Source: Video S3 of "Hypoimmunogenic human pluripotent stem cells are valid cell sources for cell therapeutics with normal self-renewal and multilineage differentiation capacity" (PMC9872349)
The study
The authors edit human embryonic stem cells (line WA09/H9) to change their HLA class I molecules so that immune cells should react to them less. They then test self-renewal and differentiation into neurons, cardiomyocytes and hepatocytes against unedited wild-type cells.

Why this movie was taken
It is one of four matching movies, one each for wild type and three edited lines, of cultures put through a cardiac differentiation protocol (CHIR99021, then IWP2, in RPMI/B27). This one is the B2M-mHLAG line: HLA-G1 is inserted into both copies of the B2M gene, so free B2M is lost and a membrane-bound β2m-HLA-G1 fusion protein is made. Single panel of live cells in transmitted light, with no fluorescent marker described; contrast comes from the cells themselves, and thick areas look dark. The paper does not identify individual structures in this field. Culture age, frame interval and scale are not given for the movie, and no clock or scale bar is visible in the frames supplied.

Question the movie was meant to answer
What movement, if any, do the differentiated cells show, where in the field, and with what pattern over time?

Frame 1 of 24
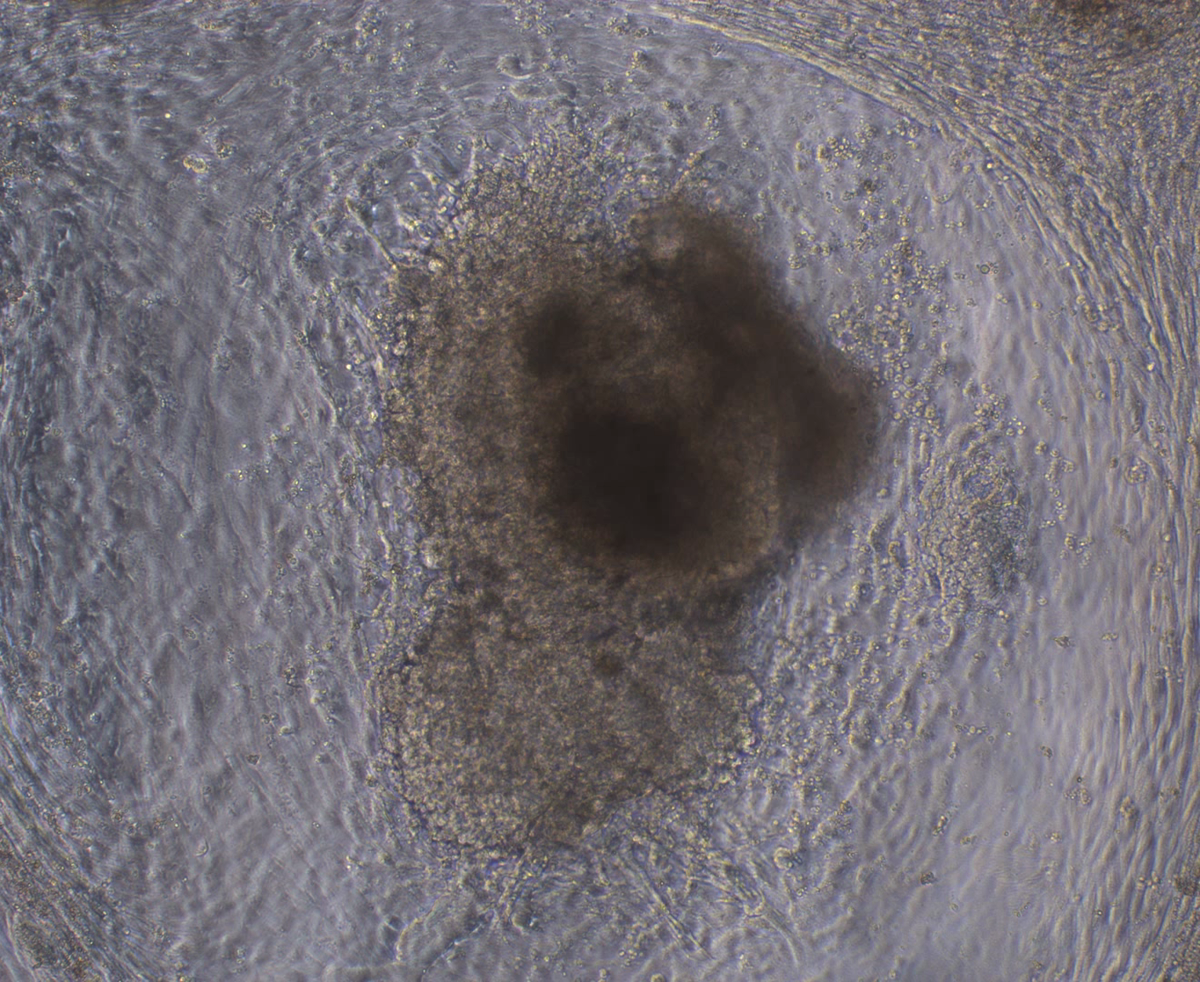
The edited stem cells have been pushed toward heart muscle, and here they have sorted into a multilayered aggregate sitting on a spread cell sheet. In this kind of protocol, CHIR99021 activates Wnt signalling to induce mesoderm, and IWP2 then blocks Wnt secretion so that some cells become cardiomyocytes. The mound is dense enough to block light at its core and thins into a granular skirt of tightly packed cells. Around it lies a flat layer of elongated cells, aligned in curved bands farther out; these are probably stromal or fibroblast-like cells, though no marker confirms either identity.

Working cardiomyocytes depolarise spontaneously, calcium enters and triggers further release from the sarcoplasmic reticulum, and myosin pulls on actin in the sarcomeres. Gap junctions spread the excitation, so a connected patch shortens together and recoils, tugging passive neighbours. B2M normally partners HLA class I heavy chains and has no known direct part in contraction, so the edit should spare beating if differentiation succeeded; the movie tests that.

One still cannot show whether the tissue is contracting or resting. The aggregate is the likeliest site, and rhythmic, returning displacement there would distinguish beating from drift or cell migration.

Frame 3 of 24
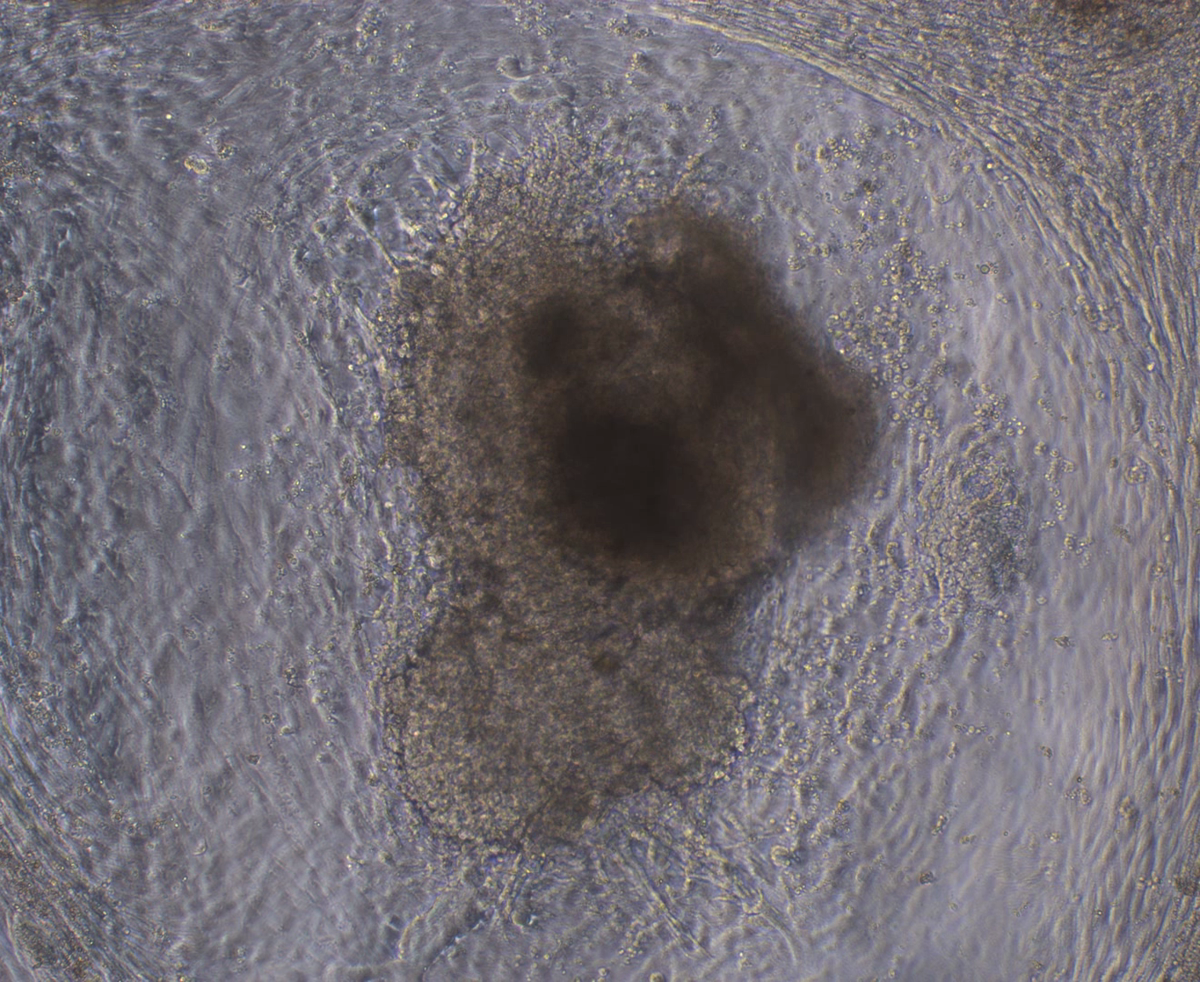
The aggregate has probably begun a contraction: after staying still into frame 2, it draws in from nearly every side by frame 3. The lower lobe narrows by about 3% as its free edge, its bottom and its opposite margin all converge, and its small dense spot, nearer the middle, moves less. The upper granular skirt moves down toward the mound, and the dense core shifts toward the skirt and lobe. The neighbouring sheet is tugged along, less with distance, while the aligned cells farther out stay in place, so the tissue is deforming rather than the whole dish moving.

Such coordinated, one-step movement fits electrically coupled cardiomyocytes shortening together as calcium frees actin for myosin to pull. A lobe merely towed by the mound should stretch or follow it; instead it loses about 4% of its projected area and the sheet beyond its edge is stretched. The lobe therefore probably contains contracting cells of its own. Slight blurring suggests that thick tissue also moves out of focus.

Slow compaction remains possible until the tissue recoils and repeats the movement.

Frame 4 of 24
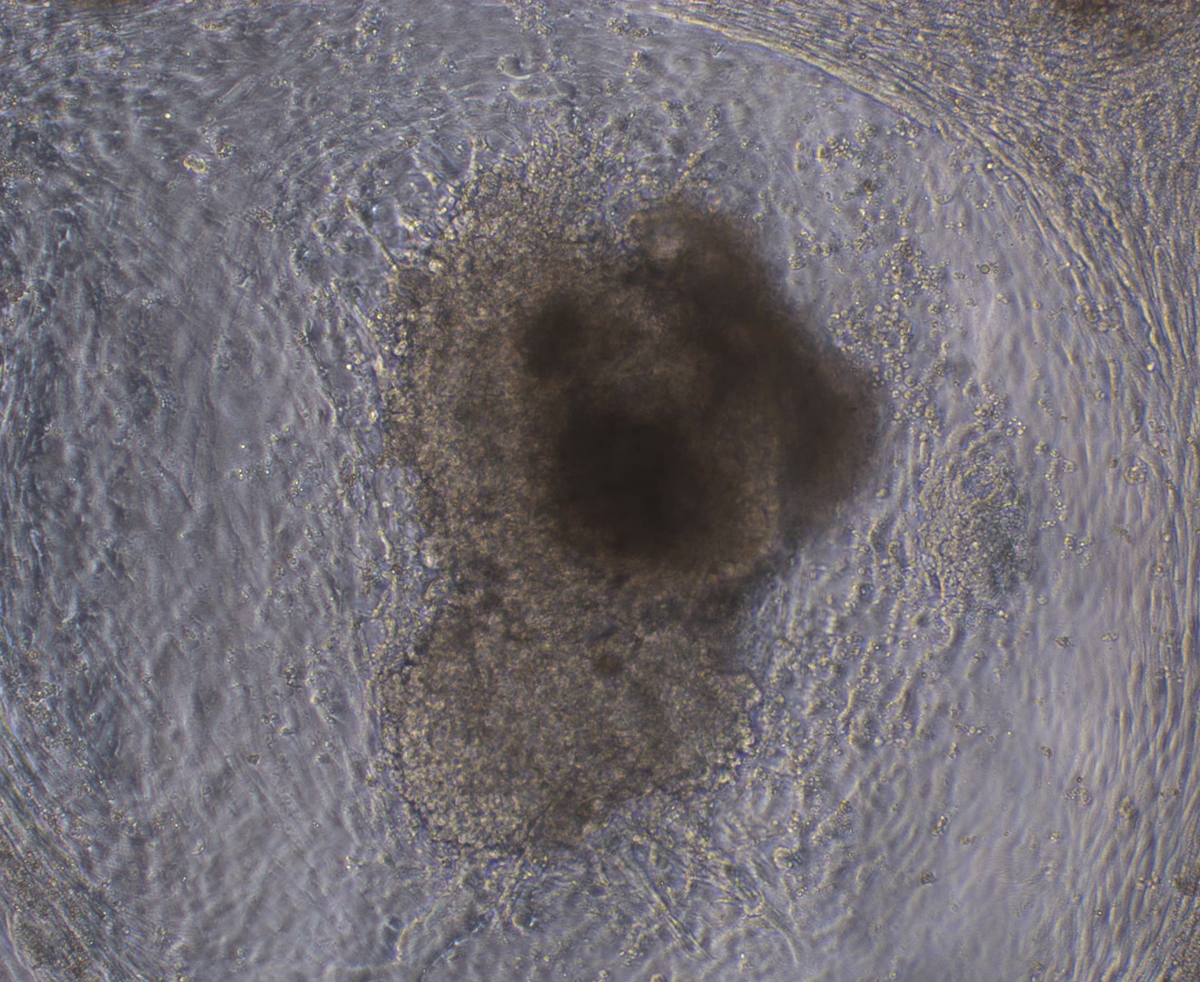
The aggregate is now relaxing: the displacement from the previous interval reverses, with over 90% of it gone by this frame. Both margins and the bottom of the lower lobe move back outward, the upper skirt returns, and the dense core swings back. The sheet that was pulled along recoils with them, and texture sharpens again as the thick tissue settles back into focus. The aligned cells farther out still hold their positions.

This in-and-out movement makes slow compaction or migration unlikely and strengthens the case for a contraction. In cardiomyocytes, relaxation follows when SERCA pumps calcium back into the sarcoplasmic reticulum and sodium–calcium exchange expels some of it. Myosin then releases actin, and the stretched matrix and neighbouring cells probably help pull the tissue back. Lobe, skirt and core reverse within the same interval, so they are mechanically linked and probably share one excitation. A few percent of the shortening remains, so this beat has lasted at least one frame interval. One cycle does not yet show a rhythm.

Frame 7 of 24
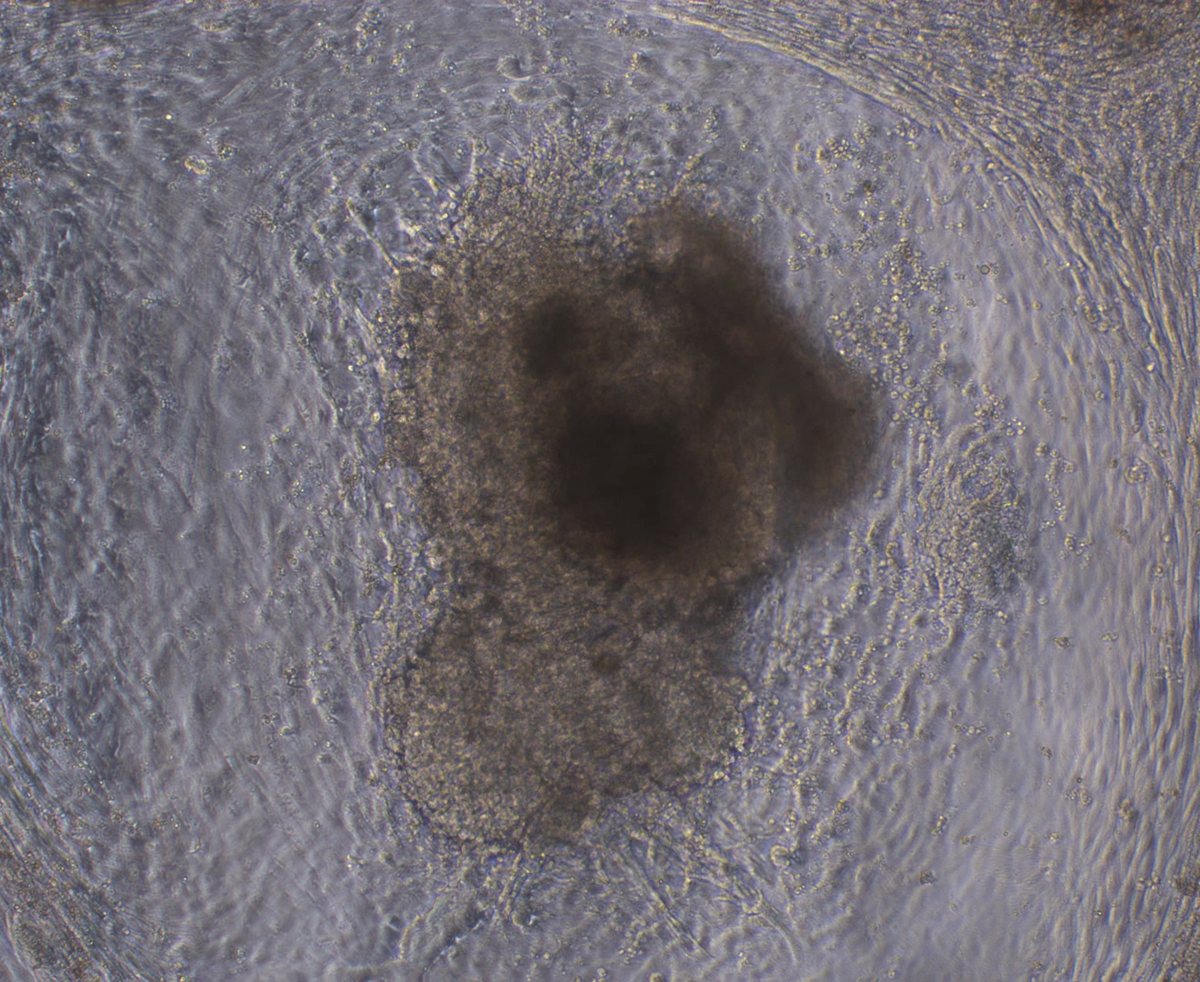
The aggregate rests briefly, then contracts a second time. Through frames 5 and 6 its tissue holds the relaxed position. By frame 7 all sides have pulled in again: both margins and the bottom of the lower lobe converge, the upper skirt moves toward the mound, and the dense core shifts toward the skirt and lobe. The lobe and skirt darken slightly and blur, as expected if shortening thickens the tissue and moves it out of focus. The adjoining sheet is tugged, while the aligned cells farther out hold still.

The pattern of displacement is nearly identical to the first contraction and its size is within about 10%, so this is a repeatable event rather than a chance tug, probably the same coupled cells firing again. In models of human embryonic stem cell-derived cardiomyocytes, beating rate is sensitive to funny current, L-type calcium current and sodium–calcium exchange (PMC3477113); such currents may be carrying the membrane to threshold in the quiet gap here. The shortened states at frames 3 and 7 are four frames apart, but one interval cannot show regularity, and without a known frame interval it gives no rate.

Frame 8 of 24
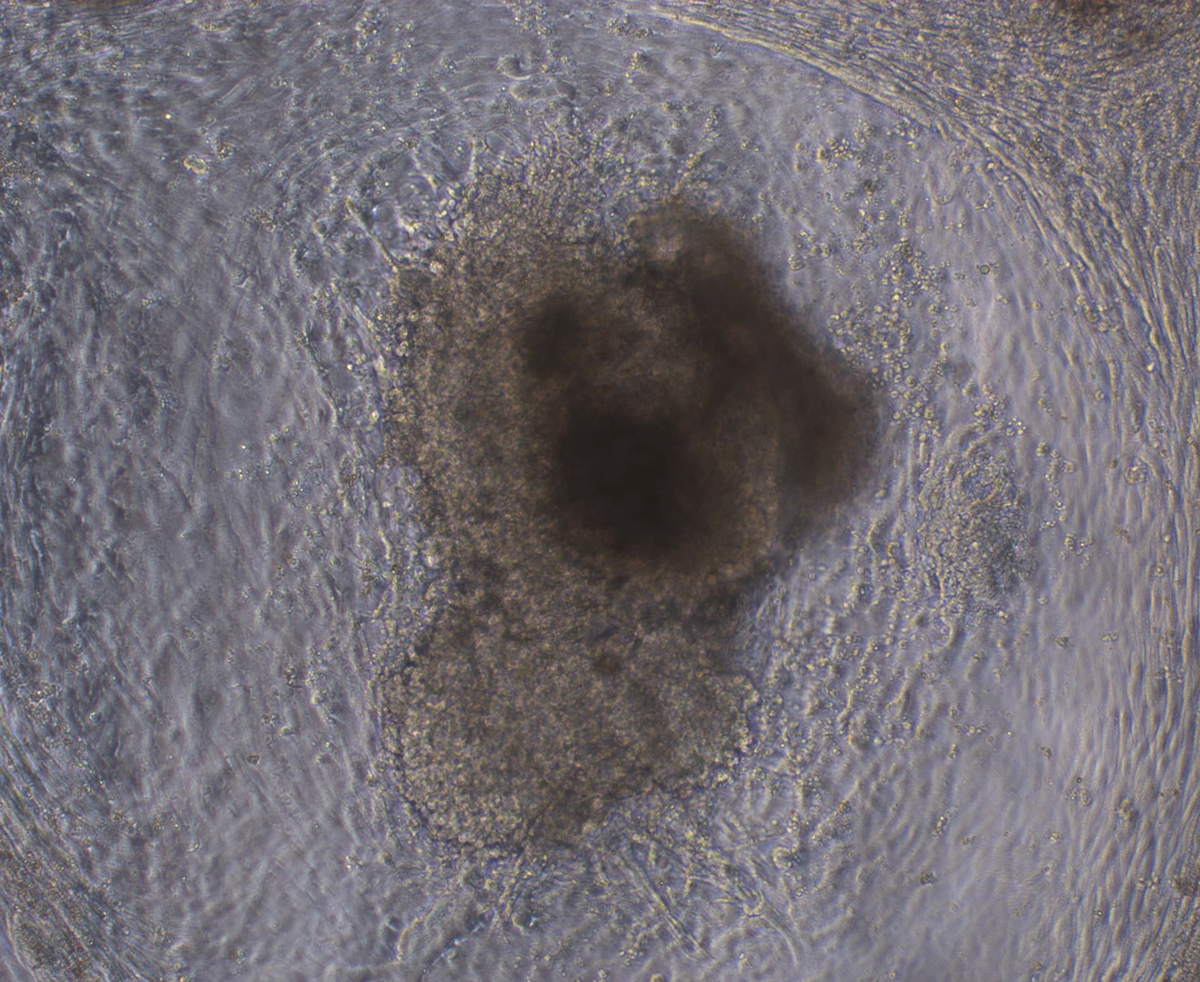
The aggregate is only partway through relaxing from its second contraction. It has given back about two thirds of its shortening, and roughly a third remains. The lower lobe's free edge moves outward and its opposite margin eases the other way; the small dense spot between them recovers about half of its smaller shift. The upper skirt lags slightly, still holding more of its displacement than the lobe. Cell outlines in the lobe sharpen partially, and the aligned cells farther out hold still.

The lobe deforms in a graded way, moving most at its margins and least near its middle, and it expands as it relaxes. That fits shortening within the lobe better than towing as a rigid block.

More shortening is left here than in the first frame after the first contraction. Probably this frame fell earlier in the relaxation, though the cells may instead be relaxing more slowly as calcium is cleared. The slight lag of the skirt could mean later excitation there or simply stickier, matrix-rich tissue. With no known frame interval, none of this gives an absolute relaxation time.

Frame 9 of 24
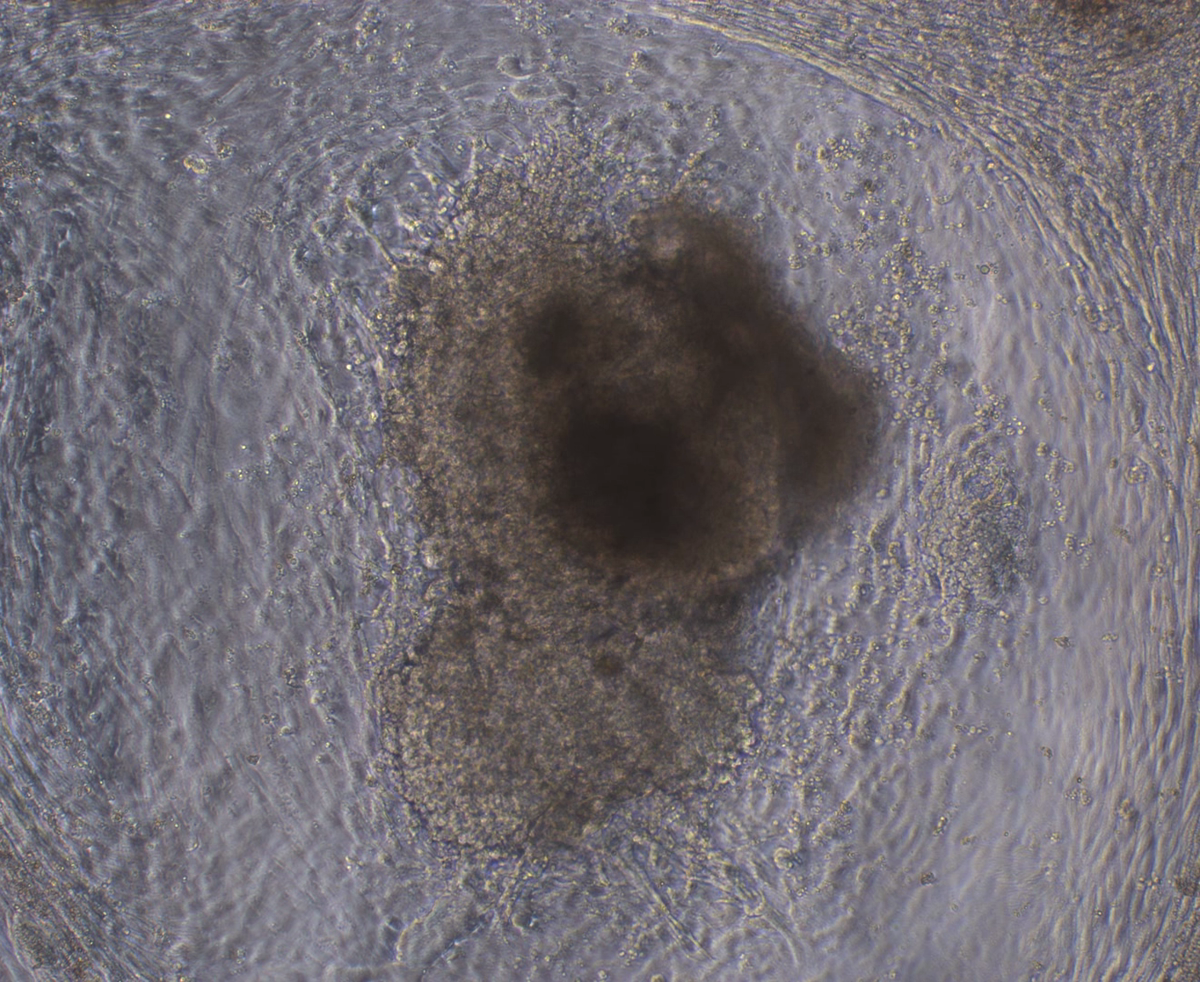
The aggregate finishes relaxing from its second contraction. The remaining third of the shortening disappears in this interval: the lower lobe's free edge moves outward to its resting place, its opposite margin and small dense spot return as well, and the upper skirt catches up. Only about 3% of the displacement is left, close to the resting position. The aligned outer cells hold still.

The second beat therefore left displaced tissue at two successive frames, so it lasted at least one frame interval. If the contractile cells are cardiomyocytes, calcium is probably now low and myosin has let go, while ion channels recover and the membrane drifts back toward threshold; none of this is visible here. If the four-frame spacing between contractions holds, the next shortening should appear near frame 11.

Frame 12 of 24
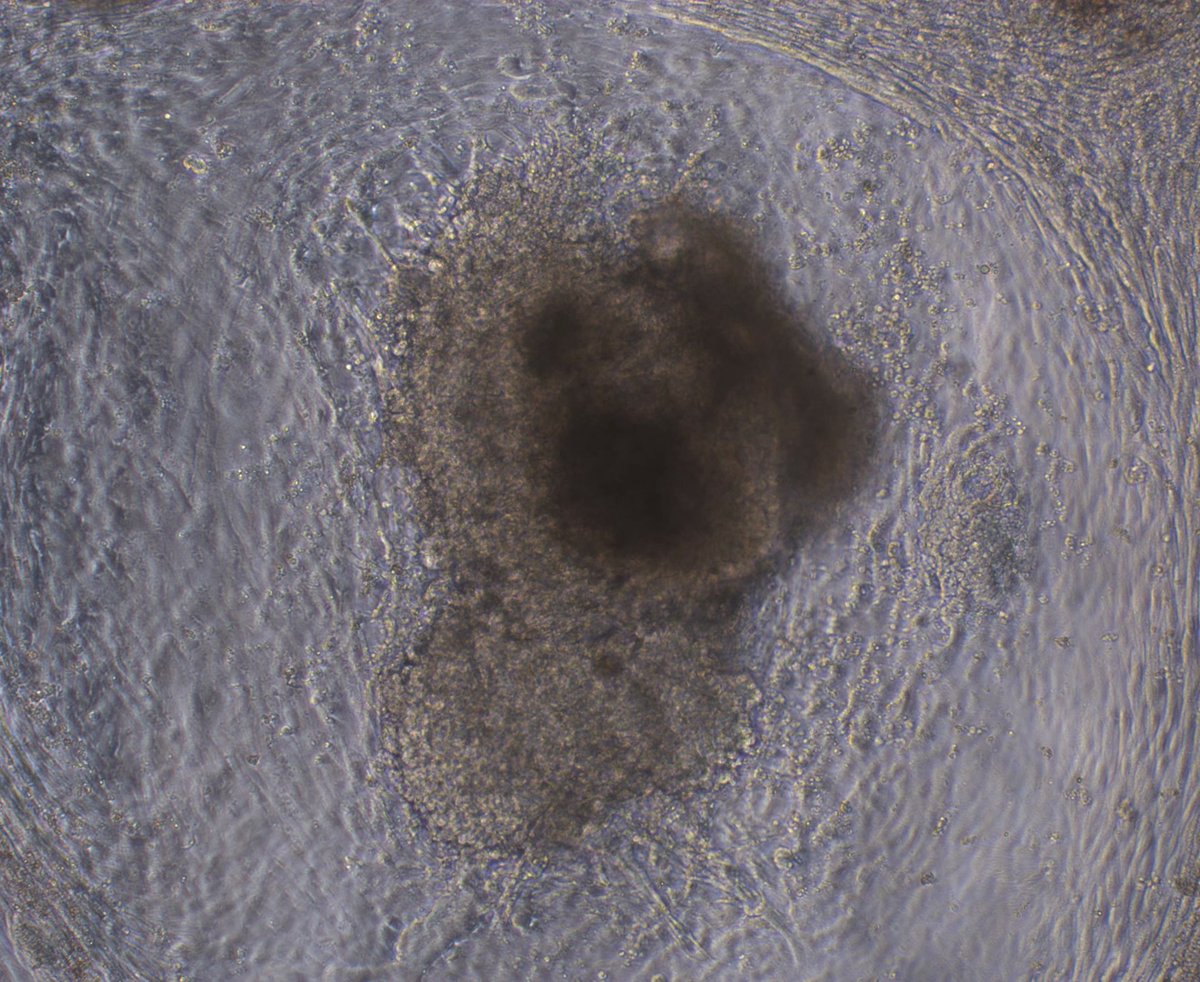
The aggregate stays relaxed throughout this interval, and the third contraction suggested for about frame 11 does not appear. The dense core, the patch beside it and the spot in the lower lobe hold their resting positions through frames 10, 11 and 12. The lobe's margins make no inward pull, and the surrounding sheet does not deform.

The quiet phase has now outlasted the one between the first two contractions. A beat like the earlier two could hardly have been missed, because both left the tissue displaced in two successive frames and so outlasted one frame interval. If the frames are evenly spaced, the beating is therefore uneven. The pacing cells may be reaching threshold at irregular intervals, or excitation may be failing to spread through the tissue. If instead the camera sampled unevenly, the gaps cannot be compared. Nothing here points to an effect of the B2M edit. The tissue's stable resting shape still favours intermittent contraction over steady compaction.

